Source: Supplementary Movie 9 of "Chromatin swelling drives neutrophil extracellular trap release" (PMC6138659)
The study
The authors isolate neutrophils from the blood of healthy human donors, stimulate them to undergo NETosis (release of their own DNA as neutrophil extracellular traps, NETs), and follow single cells live with fluorescence, interference and atomic force microscopy to study the physical side of the process.

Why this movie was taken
It looks at the interface between cell and substrate, to address the role of adhesion. Neutrophils on a glass substrate are activated with 100 nM PMA (phorbol-myristate acetate) and imaged by reflection interference contrast microscopy (RICM). The image is greyscale, in a single panel; no fluorescent marker is shown, so chromatin is not labelled here. Contrast comes from interference of reflected light: in general, dark areas are where membrane lies very close to the substrate, and brighter areas or fringes are where it is further away. The printed clock (hours:minutes) runs from 00:07 to 02:07 h over 121 frames, about 1 min apart. It probably counts from activation, but this is not stated. Scale bar 10 µm.

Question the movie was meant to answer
How does the contact between neutrophils and the surface behave over time after PMA stimulation?

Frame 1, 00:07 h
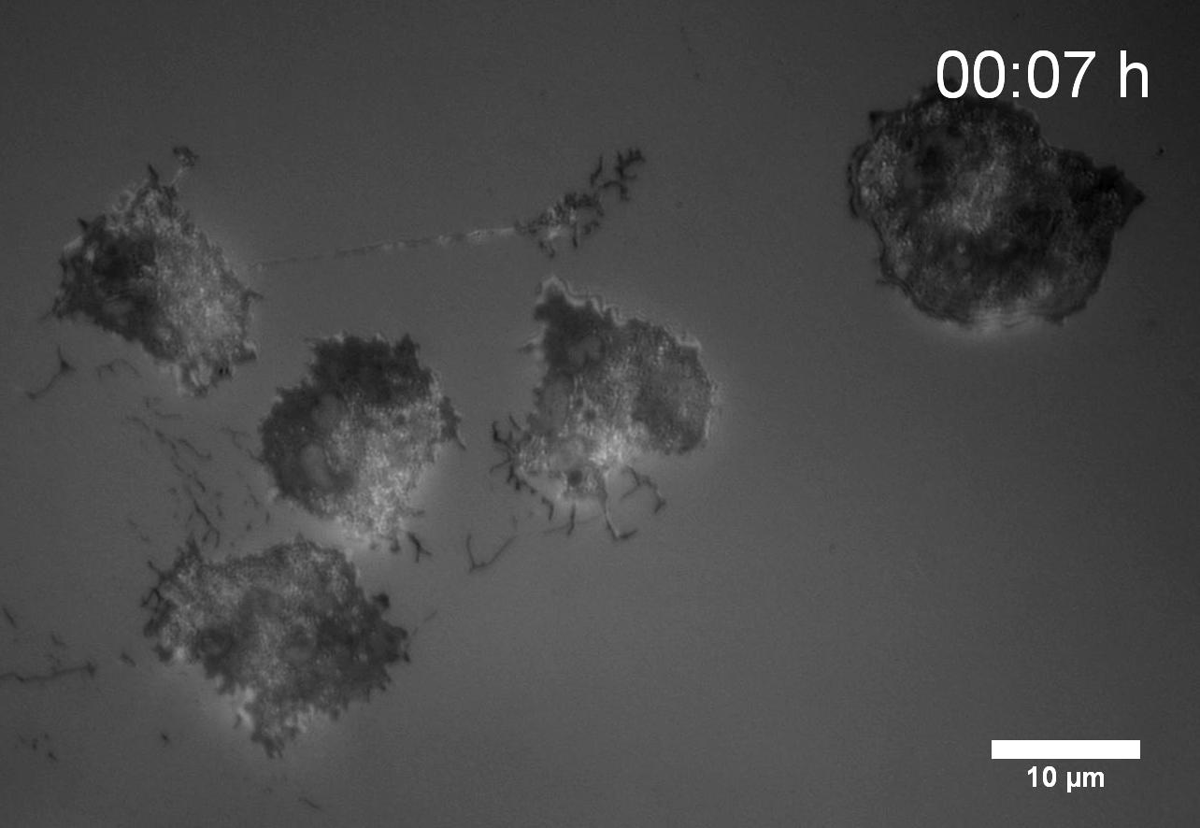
Five human neutrophils are gripping the glass through their undersides, and RICM shows that contact, not the chromatin or the cell body above. Neutrophils normally adhere through β2 integrins such as Mac-1, linked to cortical actin, and crawl by extending the front and releasing the rear. PMA bypasses receptors and switches on protein kinase C; from other work, this strengthens integrin adhesion and spreading and drives NADPH oxidase, and over hours the nucleus decondenses, the cytoskeleton breaks down and the cell ruptures to release a NET. The movie asks whether the cell keeps, remodels or loses its grip along the way.

At 00:07 the cells are already spread to roughly 13–19 µm, with ragged, spiky margins. Their adhesion is uneven: dark zones of close apposition sit beside bright, granular zones where the membrane stands further off, so in several cells one side is held more tightly. Thin branched strands on the glass, and a long tether running from one cell to a branched patch, are probably retraction fibres and membrane left by cells that recently moved or pulled back. The isolated cell has the broadest, mostly dark contact and a smoother edge, suggesting fuller spreading. Nothing here yet indicates rupture.

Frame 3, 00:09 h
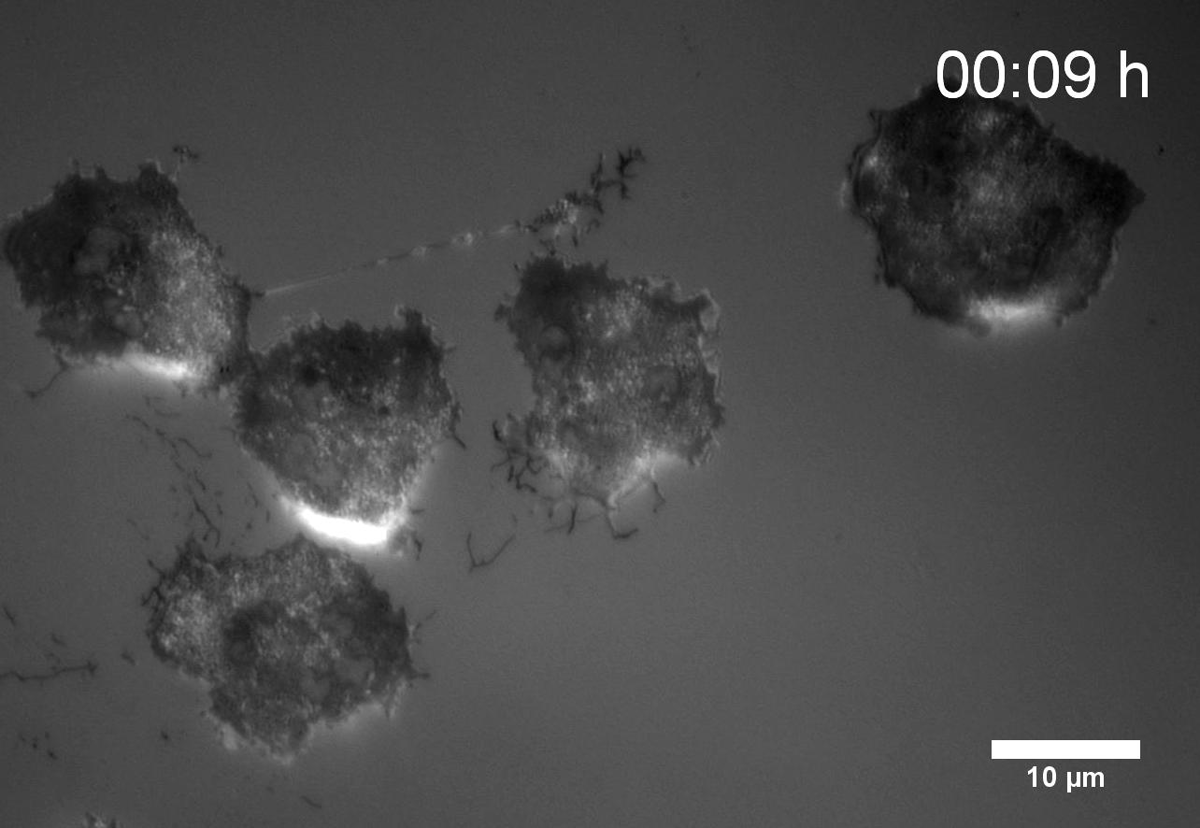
The neutrophils are spreading actively, enlarging their grip on the glass rather than crawling. The outermost cell of the cluster pushes its free edge out by roughly 3 µm, mostly within the first minute, while its opposite edge stays put. Its new margin first stands partly off the glass with bright, ragged tips, then settles into a dark, close contact. This is what actin-driven protrusion followed by integrin attachment would produce, and PMA-activated protein kinase C probably promotes both. Its central neighbour also widens until the two margins meet, and the next cell fills in notches along its edge. The lowest cell mainly redistributes its close contact, and the already well-spread isolated cell keeps its outline.

Bright crescents grow along one margin of three cells, probably where the cell body rises steeply above the glass; because they all face the same way, illumination angle may contribute, so they are not clear evidence of detachment. The fibres left on the glass stay anchored.

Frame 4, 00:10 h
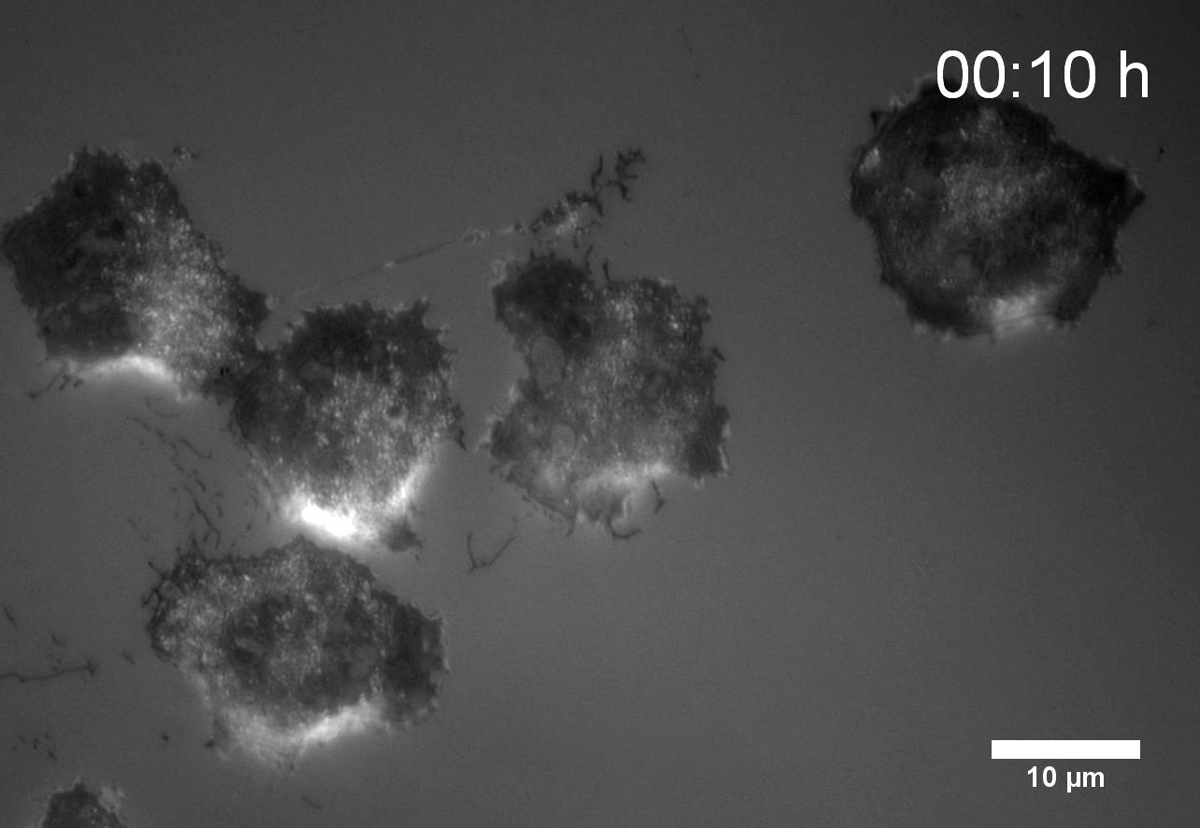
The neutrophils are still spreading, but they now give up grip in one place while gaining it in another. The lowest cell pushes out a new dark lobe, advancing its free flank by about 2 µm. Along its lower margin, close contact that was dark a minute ago turns bright, so the membrane there has probably lifted. Because the illumination did not change, this crescent is unlikely to be only an effect of viewing angle. Actin-driven protrusion with new integrin attachment on one side, and cortical contraction or adhesion release on another, would explain it.

The central cell likewise advances its upper edge and plants a small dark foot beside its bright margin. Its neighbour spreads over the branched fibres at its edge, reusing ground already covered. The isolated cell now forms dark contact around its bright patch, closing a nearly continuous adhesive rim. The long tether fades, probably thinning or lifting off the glass, and a sixth cell edges into view.

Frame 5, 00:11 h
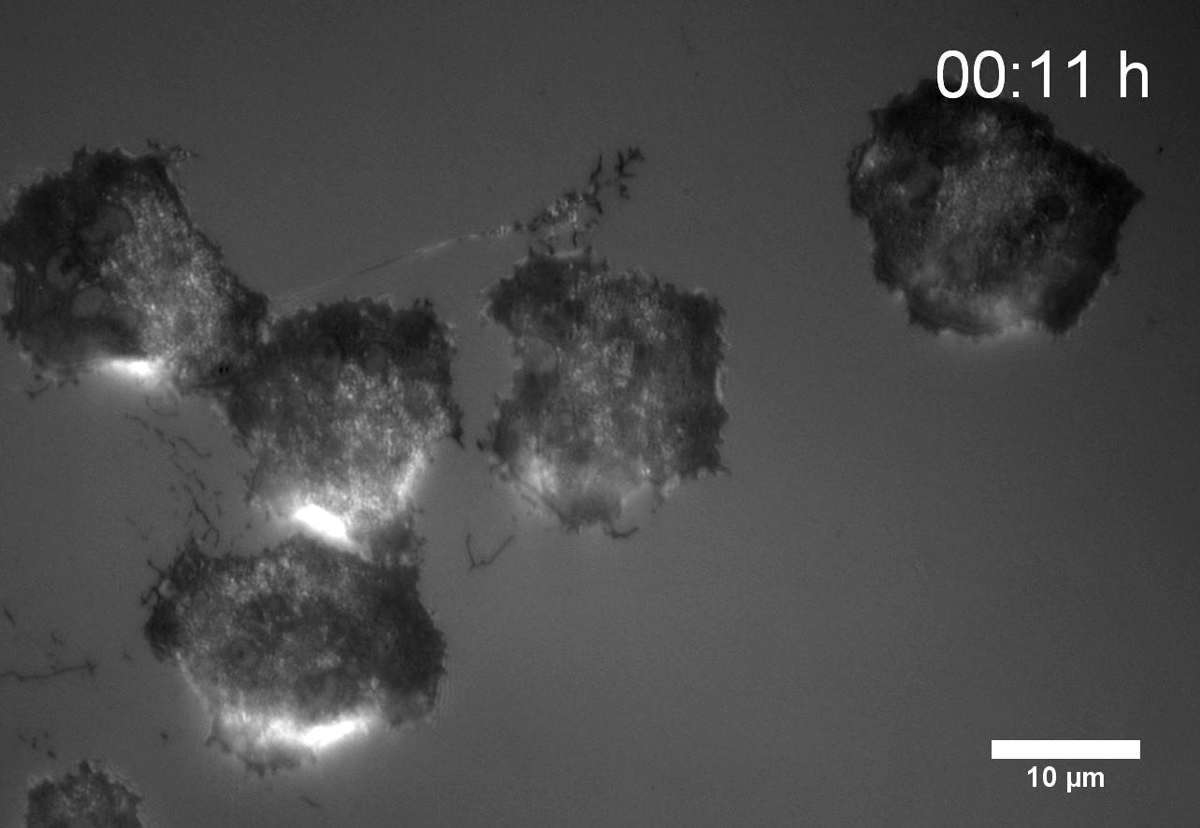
The neutrophils are still converting loosely held membrane into close contact, mainly by filling gaps in their margins. The lowest cell widens its dark flank upward into the notch below the central cell, whose small foot also grows until the two margins meet. It also darkens across much of its underside and along the side facing the old fibres, so the membrane there has settled closer to the glass. Protein kinase C-driven actin protrusion and integrin binding probably still power this.

The lowest cell's bright crescent intensifies, yet a dark, ragged rim lies beyond it, so this looks more like an arch between attached zones than a peeling edge. The next cell replaces much of its bright lower band with dark contact, while the outermost cell's dark zone breaks into paler patches, probably local lifting. The sixth cell advances by roughly 1–1.5 µm.

The long tether is visible again, so its earlier fading was probably a height change rather than thinning or loss.

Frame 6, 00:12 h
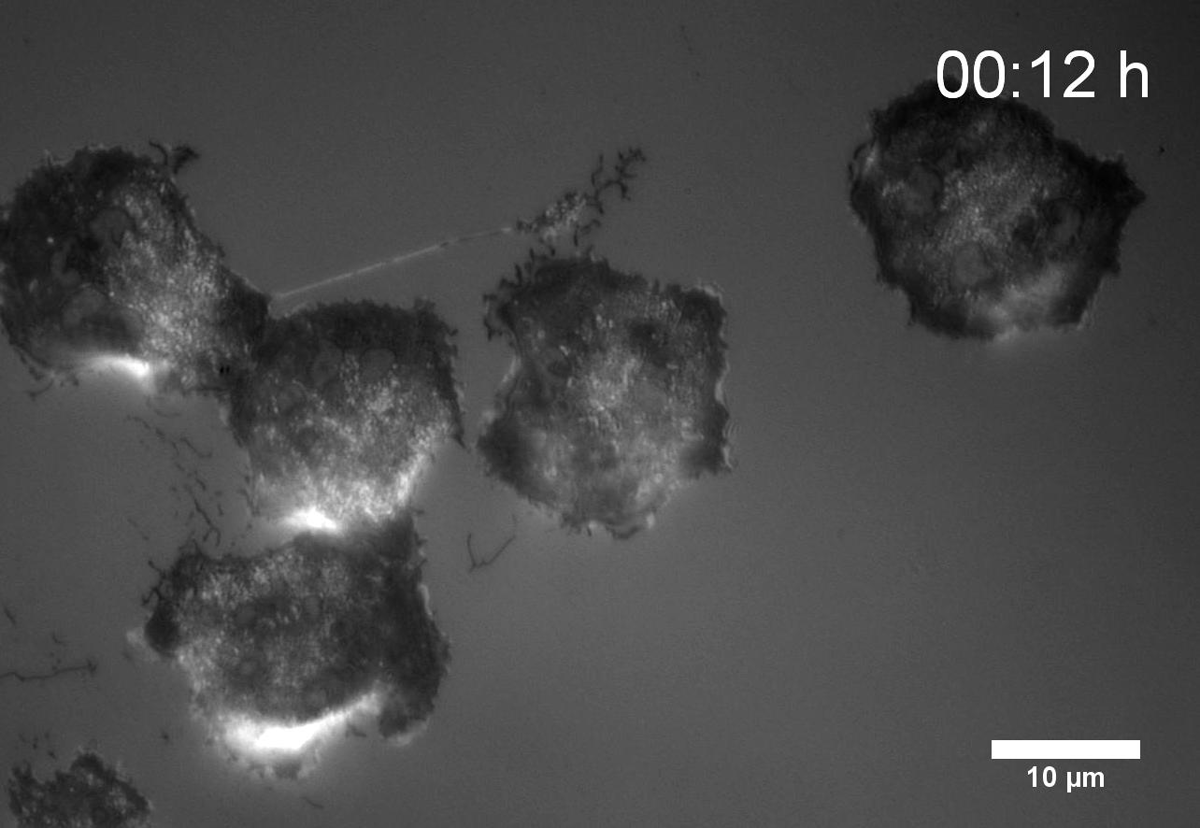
The neutrophils keep spreading, but the lowest cell is now clearly redistributing its grip. Its dark flank becomes continuous into the notch below the central cell and plants a lobe about 1 µm further along its lower side, while its bright crescent widens. The rim beyond the crescent has lost much of its dark contact, yet the outline there does not draw back, so this margin has more probably lifted than retracted. Local actin protrusion and integrin binding, balanced by cortical contraction pulling on weaker adhesions, would explain both.

The central cell's small foot now presses against the lowest cell's flank, and the two cannot be told apart for this minute. The central cell's bright patch shrinks beside it.

The next cell fills its concave flank and replaces loosely held membrane there with a dark, close contact. The sixth cell widens by about 1.5 µm. The tether is now straighter and more continuous, consistent with tension, though a height change could contribute. The isolated cell holds its outline.

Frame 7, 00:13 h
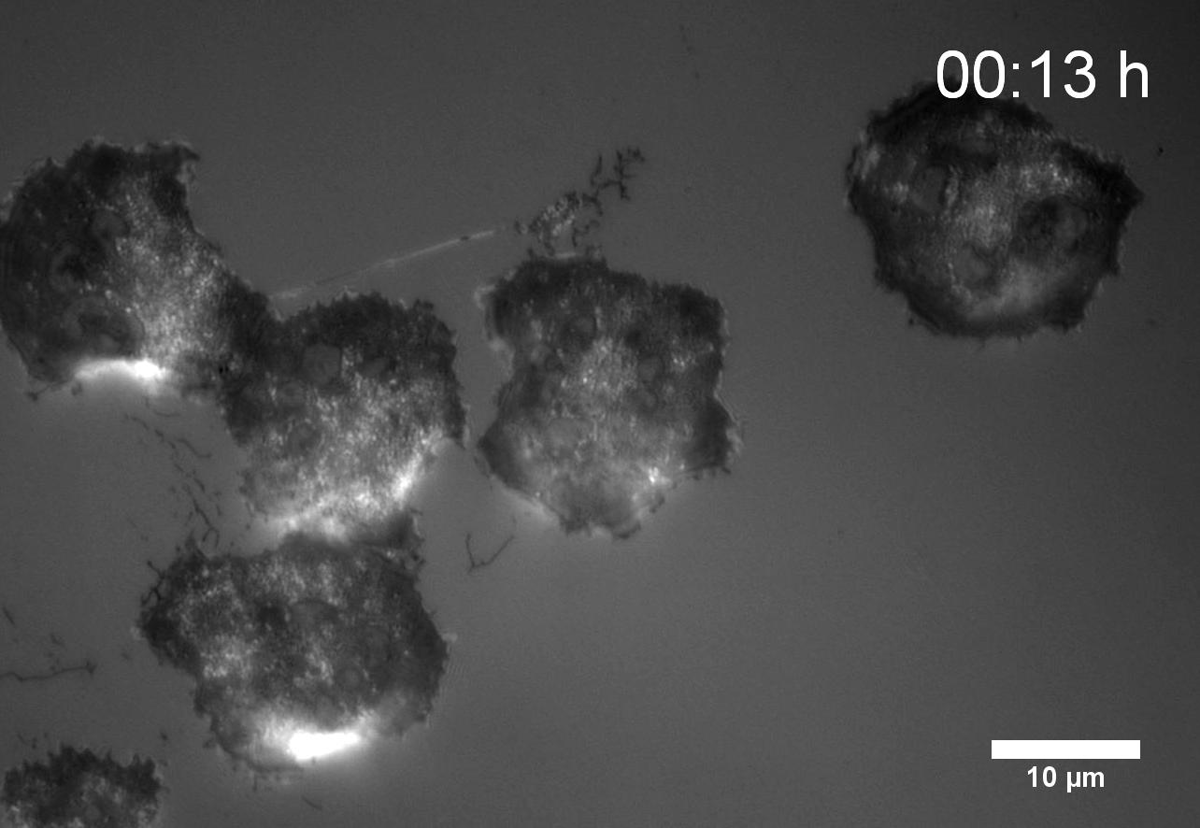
The neutrophils' loosening of grip proves reversible, at least locally. The lowest cell restores close contact along much of its lower margin: its long bright crescent shrinks to a compact patch, with a new darker rim outside it, and the notch beside its dark lobe fills so that the outline becomes rounder. The lifted margin has spread and re-attached. Renewed actin protrusion with integrin binding probably did this, while part of the cell's strongly dark flank becomes paler, so adhesion is being redistributed as well as gained.

The central cell brings much of its bright lower margin closer to the glass, although its concave side stays raised. A faint boundary now separates the small foot from the lowest cell, as expected if the foot belongs to the central cell. The next cell lifts slightly along one lower edge but extends its opposite flank, and the sixth cell advances about 1 µm. The tether loses visible contact near the branched patch, through lifting or breakage.

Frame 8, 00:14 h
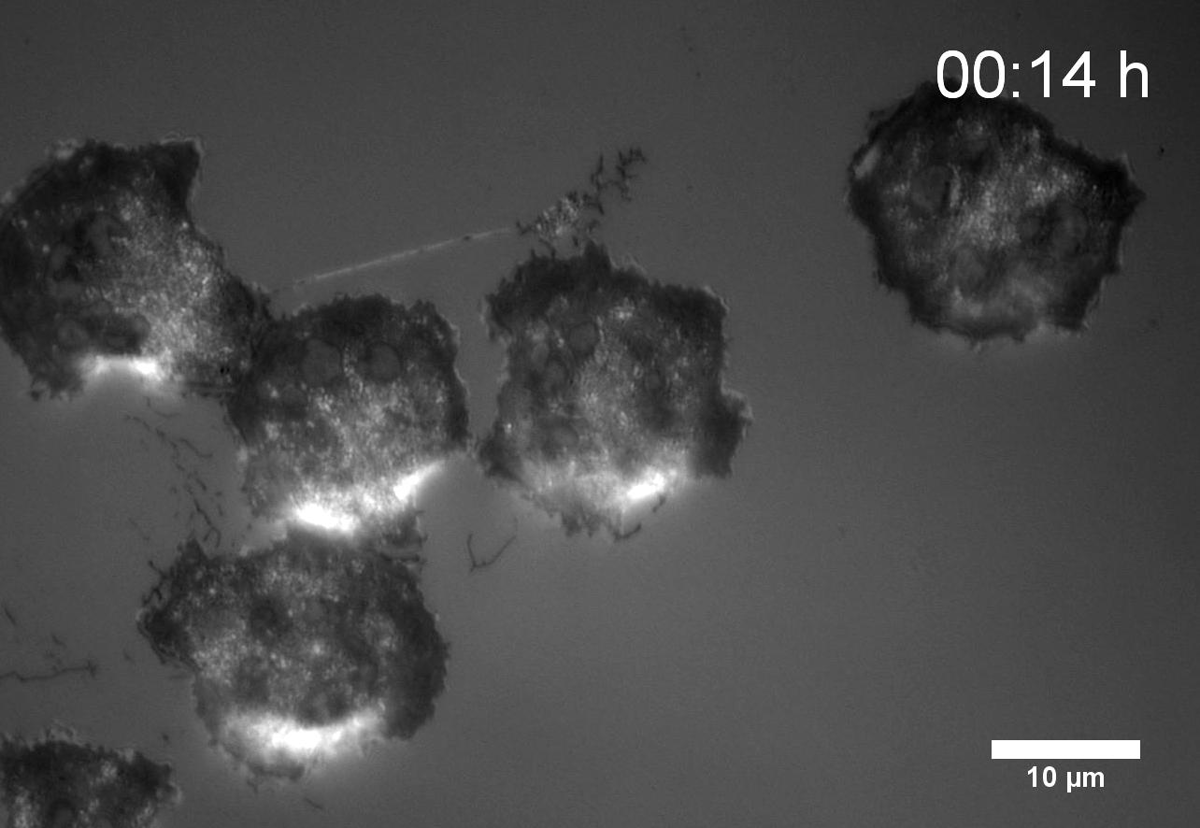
The neutrophils are lifting their lower margins again while tightening or extending contact elsewhere, so their grip is cycling rather than settling. The next cell shows this best: along its lower edge, close contact gives way to a bright band, leaving a ragged dark fringe and a thin attached strand, while it advances its outer flank by about 1 µm and pushes its upper edge toward the branched patch. Cortical contraction probably peels weaker integrin attachments on one side as actin-driven protrusion makes new ones on the other.

The central cell raises its lower margin in the same way, and the small foot breaks into paler strips, probably losing close contact. The lowest cell's bright patch widens back into a crescent, so its recovery last minute was brief, yet its adjacent flank darkens. The outermost cell fills in its upper corner, and the isolated cell's adhesive rim darkens.

The tether again reaches the branched patch, making breakage unlikely; it had probably lifted.

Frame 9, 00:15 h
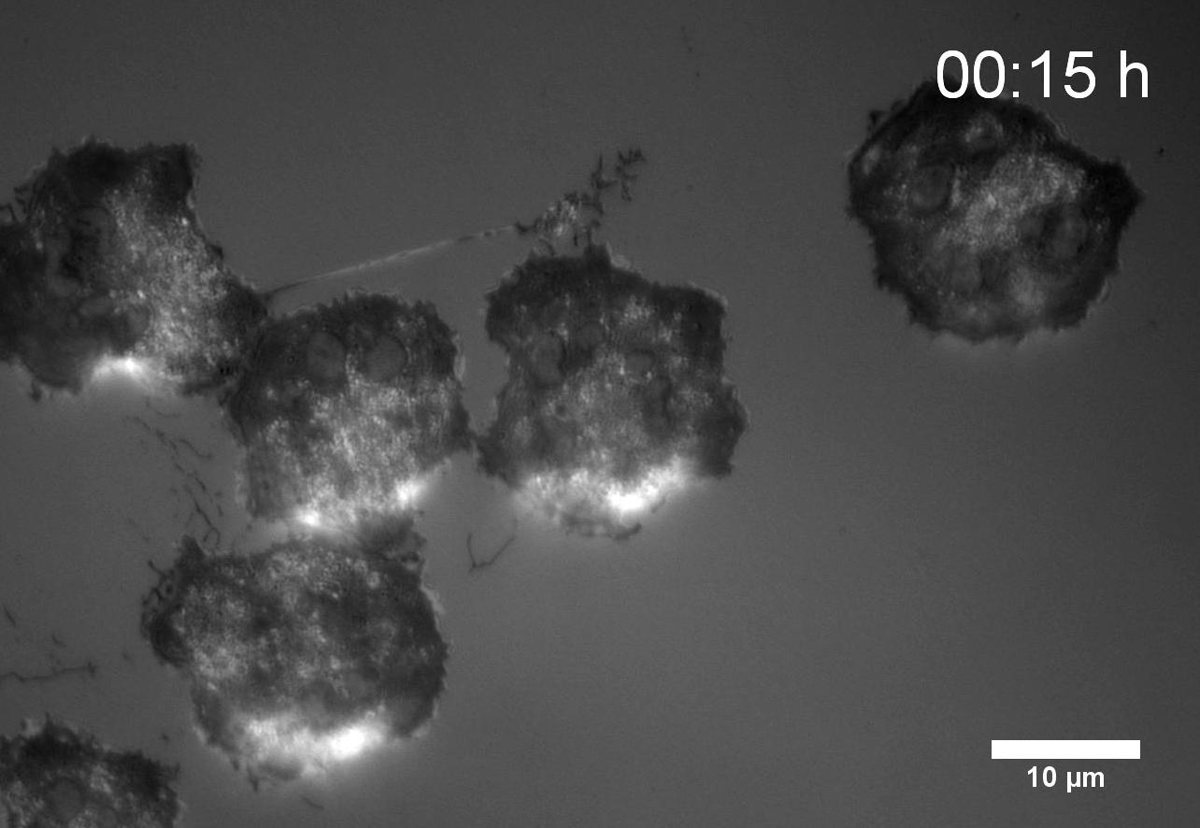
The neutrophils keep trading grip between regions, and neighbouring cells now take opposite courses. The central cell settles its lower margin: the bright band shrinks to two patches and dark contact reaches down its side, so the lifting I saw last minute was partly reversed. The next cell instead lifts further. Its raised band widens and leaves only a thin attached strip outside it, while its pointed side corner spreads until it meets the central cell. Local cortical contraction against actin-driven spreading probably sets which margin wins.

The central cell's small foot fills in again as a fan that grades into its underside, pressed against the lowest cell's flank but still edged by a thin line on that side. The lowest cell loses some close contact at its lower lobe, and the isolated cell darkens more of its underside. The tether now visibly meets the outermost cell's tip.

Rounded outlines about 3 µm wide sharpen in several cells; they may be nuclear lobes or vacuoles near the basal membrane, though focus could contribute.

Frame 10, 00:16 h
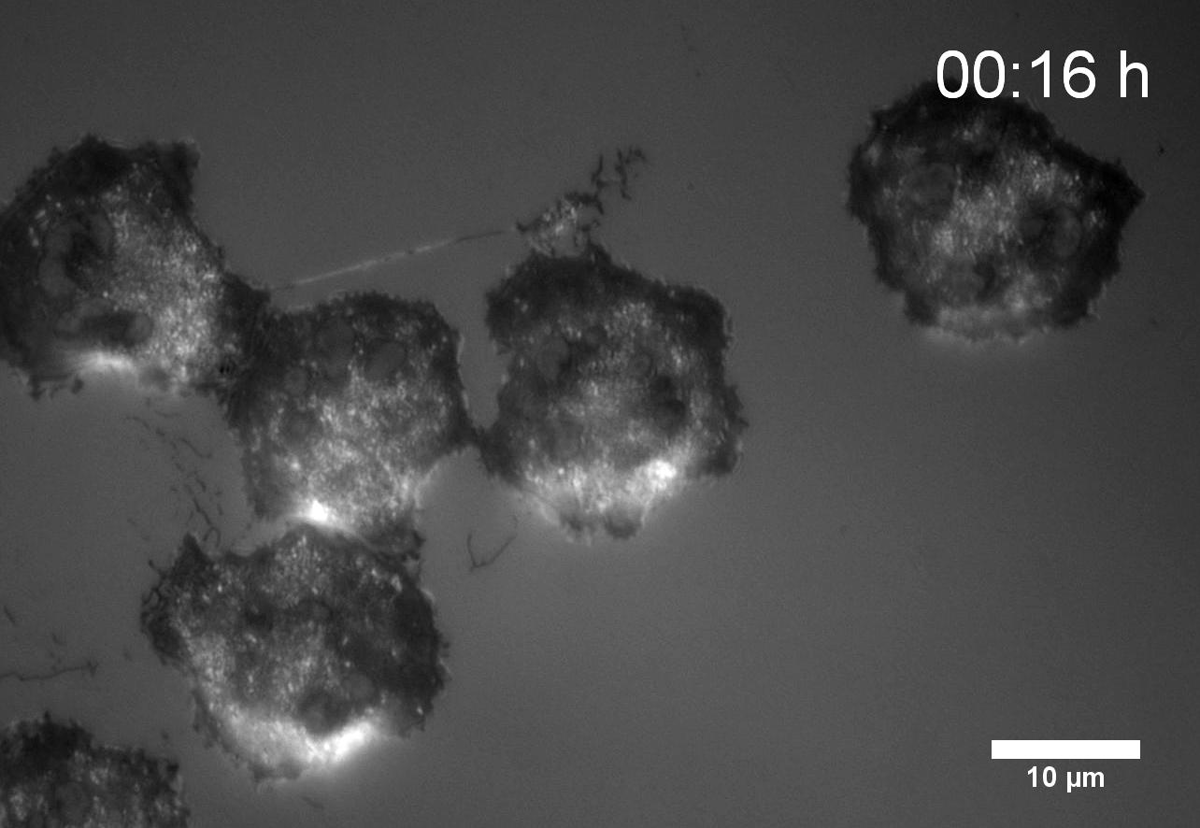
The neutrophils go on exchanging close and loose contact, now beneath the cell body as well as at the rim, and again in opposite directions. The lowest cell gains: it darkens its whole outer flank and forms a rounded dark zone about 3 µm wide just inside its bright crescent. The next cell gains a little dark interior contact too. The outermost and isolated cells lose some, their interiors paling within the minute. Nuclear lobes or vacuoles pressing the basal membrane downward could produce the rounded patches, as could local integrin attachment. The rounded outlines in the central cell fade or appear elsewhere within the minute, so these structures probably shift, although focus may contribute.

The central cell loses one of its two raised patches. The small foot now grades into its underside, with a boundary facing the lowest cell, which supports the central cell as its owner.

The next cell lowers part of its raised band and thickens its thin strip into short lobes, partly reversing last minute's lifting. The isolated cell instead lifts part of its lower rim.

